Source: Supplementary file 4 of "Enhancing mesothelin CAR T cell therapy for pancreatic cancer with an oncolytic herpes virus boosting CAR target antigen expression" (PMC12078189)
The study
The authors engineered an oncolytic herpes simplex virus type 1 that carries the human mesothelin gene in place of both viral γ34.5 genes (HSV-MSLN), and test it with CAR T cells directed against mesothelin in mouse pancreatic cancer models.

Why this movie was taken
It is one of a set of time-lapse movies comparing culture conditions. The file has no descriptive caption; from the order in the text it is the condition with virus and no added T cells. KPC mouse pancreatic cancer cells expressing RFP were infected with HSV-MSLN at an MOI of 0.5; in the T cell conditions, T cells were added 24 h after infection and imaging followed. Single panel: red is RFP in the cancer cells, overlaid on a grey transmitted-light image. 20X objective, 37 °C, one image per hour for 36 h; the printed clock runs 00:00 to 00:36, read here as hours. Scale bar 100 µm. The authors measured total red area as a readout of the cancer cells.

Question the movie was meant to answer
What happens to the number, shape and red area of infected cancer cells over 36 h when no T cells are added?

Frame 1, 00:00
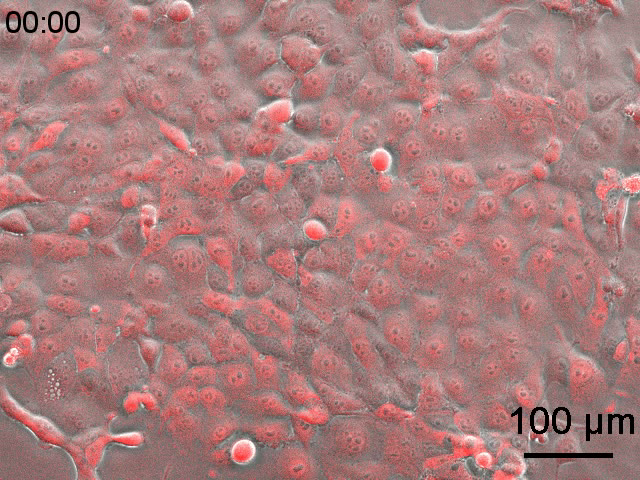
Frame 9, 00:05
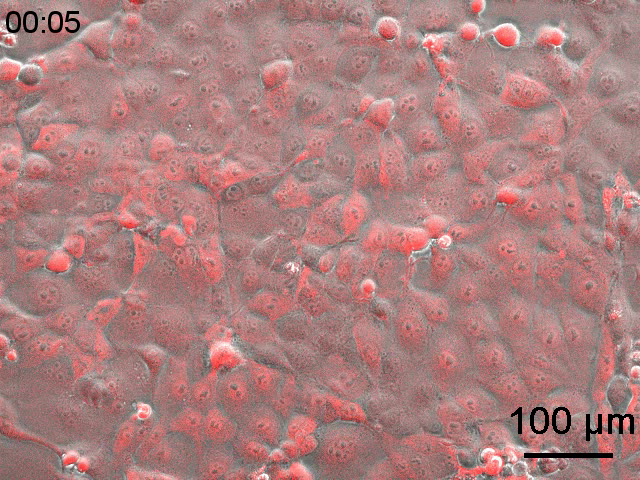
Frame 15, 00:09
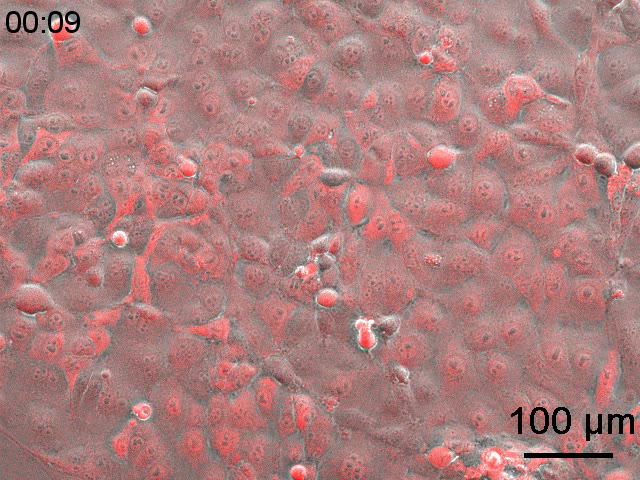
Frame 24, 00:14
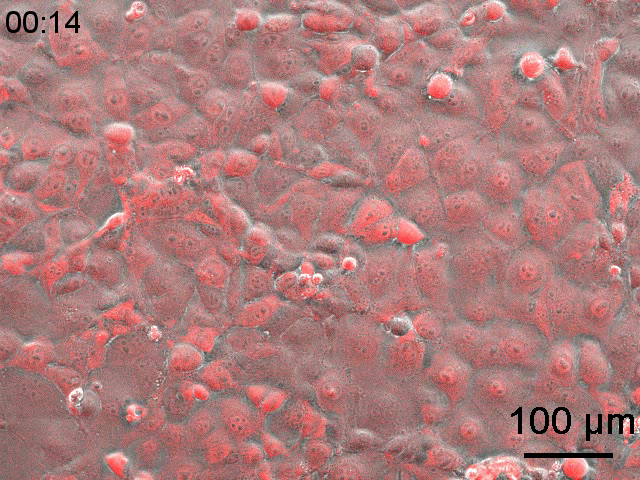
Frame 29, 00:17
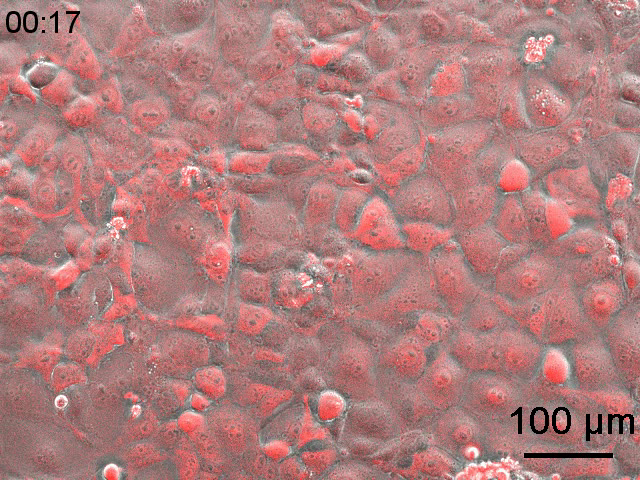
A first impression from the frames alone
The sheet loses about half its cells in one sampled area yet stays closed, because survivors become very broad. Seen: cells are small and tightly packed at 0 h. From about 12 h broad, flat cells appear, and by 28-36 h they dominate the right half and the ground below the centre. In one square about 250 µm wide, the earlier by-eye count fell from about 37 nuclei to about 17 cells, with no lasting hole. Inference: enlargement, not only division, preserves cover. The cause could be spreading into vacated space, a cell-cycle block with continued growth, endoreplication or failed cytokinesis, or virus-driven fusion. If infected or bystander cells enlarge rather than lyse, confluence would hide the loss of cells and each survivor would offer more membrane to CAR T cells. Some broad, pale cells also appear in the probable virus-free movie, so a viral cause is not shown.

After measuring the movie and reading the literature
Infected cancer sheet thins as cells spread
In one field of mouse pancreatic cancer cells treated with a tumour-killing virus, all four areas counted held fewer cells after 36 hours without lasting holes, and in the best-measured area the cells had become about twice as broad; whether the virus causes this was not tested.

A sheet of cells can lose members without opening if the others spread. In this movie, density fell in all four boxes counted, two of which overlap, in one field. Whether the virus is the cause could not be tested: there is no infection marker, DNA stain, membrane label or replicate, and I did not count the uninfected control.

In the square right of centre, about 46 nuclei at the start became about 34 at 13 h, while nuclei were still clear, and about 21 cell domes at 36 h. Mean area per cell roughly doubled. Three more boxes went from about 88 to 73 to 50 in total. No lasting hole formed in the right square. The scale of the image texture rose 1.4-fold in that square, in line with the counts, but did not rise lastingly in the left or top boxes, and a whole-field version showed no lasting enlargement at all. The broad cells are therefore a regional feature; the left stays crowded with small cells.

I then asked whether cells died or moved. Patches marked at 0 h and followed by optical flow grew 1.3- to 1.8-fold in all four overlapping boxes, and shrank slightly in the uninfected culture (0.83-0.96). Part of the fall is thus outward movement. Correcting for it gives a rough net loss near 30% in one patch, not half. Two cautions apply to the comparison: apparent motion was larger in the control, so its tracking may be noisier, and the infected field began with gaps that the control lacked.

The best account is ordinary: some cells round up, fragment or detach, and others flatten into the space, as neighbours do around extruded cells (PMC7810754, abstract). Growth without division may contribute; some nuclei look large, but I did not measure them. Wide fusion is unlikely, since bright and dim cells remain distinct neighbours, though that evidence is weak. Broad pale cells also occur without virus.

The paper identifies this file as virus alone and reports its red area as nearly unchanged (Fig. 3c) alongside a moderate loss of viability (Fig. 1e). I found no cell density or size in the text read, in Figs. 1 and 3 or in the supplementary text. The inverse link between density and cell size is well documented in damaged corneal endothelium (PMC13736856). What is left is a single-field example in a virus-treated cancer sheet, with the practical point that a flat area curve need not mean a constant number of cells. It is a new case of a known kind, of modest interest.

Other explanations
1. Movement into early gaps or out of the field with little death. About 15% as sole cause: supported by patch growth (4 of 4); against, density fell in 4 of 4 boxes and debris accumulates.
2. Cell-cycle block with growth, or endoreplication. About 10% as main cause: some nuclei look large or many-nucleolated, but nuclear size was not measured and no DNA stain exists.
3. Virus-driven fusion. About 5%: bright and dim cells remain distinct neighbours, and the 10-90% red range widens from 30-67 to 31-80. Weak evidence, since rising red brightness also widens it; one broad many-nucleolated cell followed hourly showed no merging (1 of 1).
4. Counting or focus artefact. About 5%: nuclei fade late, but the count had already fallen at 13 h.
5. Normal behaviour of KPC sheets at this density, unrelated to virus. This bears on the cause rather than on spreading, and could hold together with the best account; about 25%. The control does not stretch, but its starting density differs and its tracking may be noisier.

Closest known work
Nearest opened: PMC13736856. After UVA, mouse corneal endothelial density falls from 148.7 to 59.8 cells/field while mean cell size rises from 1808 to 4653 px2, with polyploidy. Same inverse link between density and size; differs in tissue, injury, time scale, and in having DNA content measured. Left as new: only that the same link appears in one field of an HSV-MSLN-treated pancreatic cancer sheet whose red area is reported as flat.
PMC10317221 (opened): HSV-1 in human fibroblasts causes rounding and broken contacts, and a VP22-null virus spreads without visible damage; no density or survivor area in the passages read.
PMC5676043 (opened): single-cell HSV-1 time-lapse in which density, motility and cycle stage predict infection; no sheet thinning in the passages read.
PMC7810754 (abstract only): neighbours extend protrusions to seal the site of an extruded apoptotic cell; no virus.
PMC10066035 (abstract only): extrusion of enterovirus-infected cells from colon organoids; different virus, no density or size.
PMC6703715 (abstract only): wound-induced polyploidisation in fly epithelium.

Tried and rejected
Whole-field texture as a size measure: it detected a synthetic 1.41x zoom but gave no lasting enlargement in the movie. I think debris and contrast mask it, but that is inference and the result counts against a sheet-wide claim. Texture length was not compared between movies because contrast and optics differ. Control counts: only an impression of similar density, not used as evidence. Time-reversed flow check: planned, did not run within the time limit. No flow calibration was made in the control. File 6 (opened) and file 7 (not opened) are the combination condition and were not used.

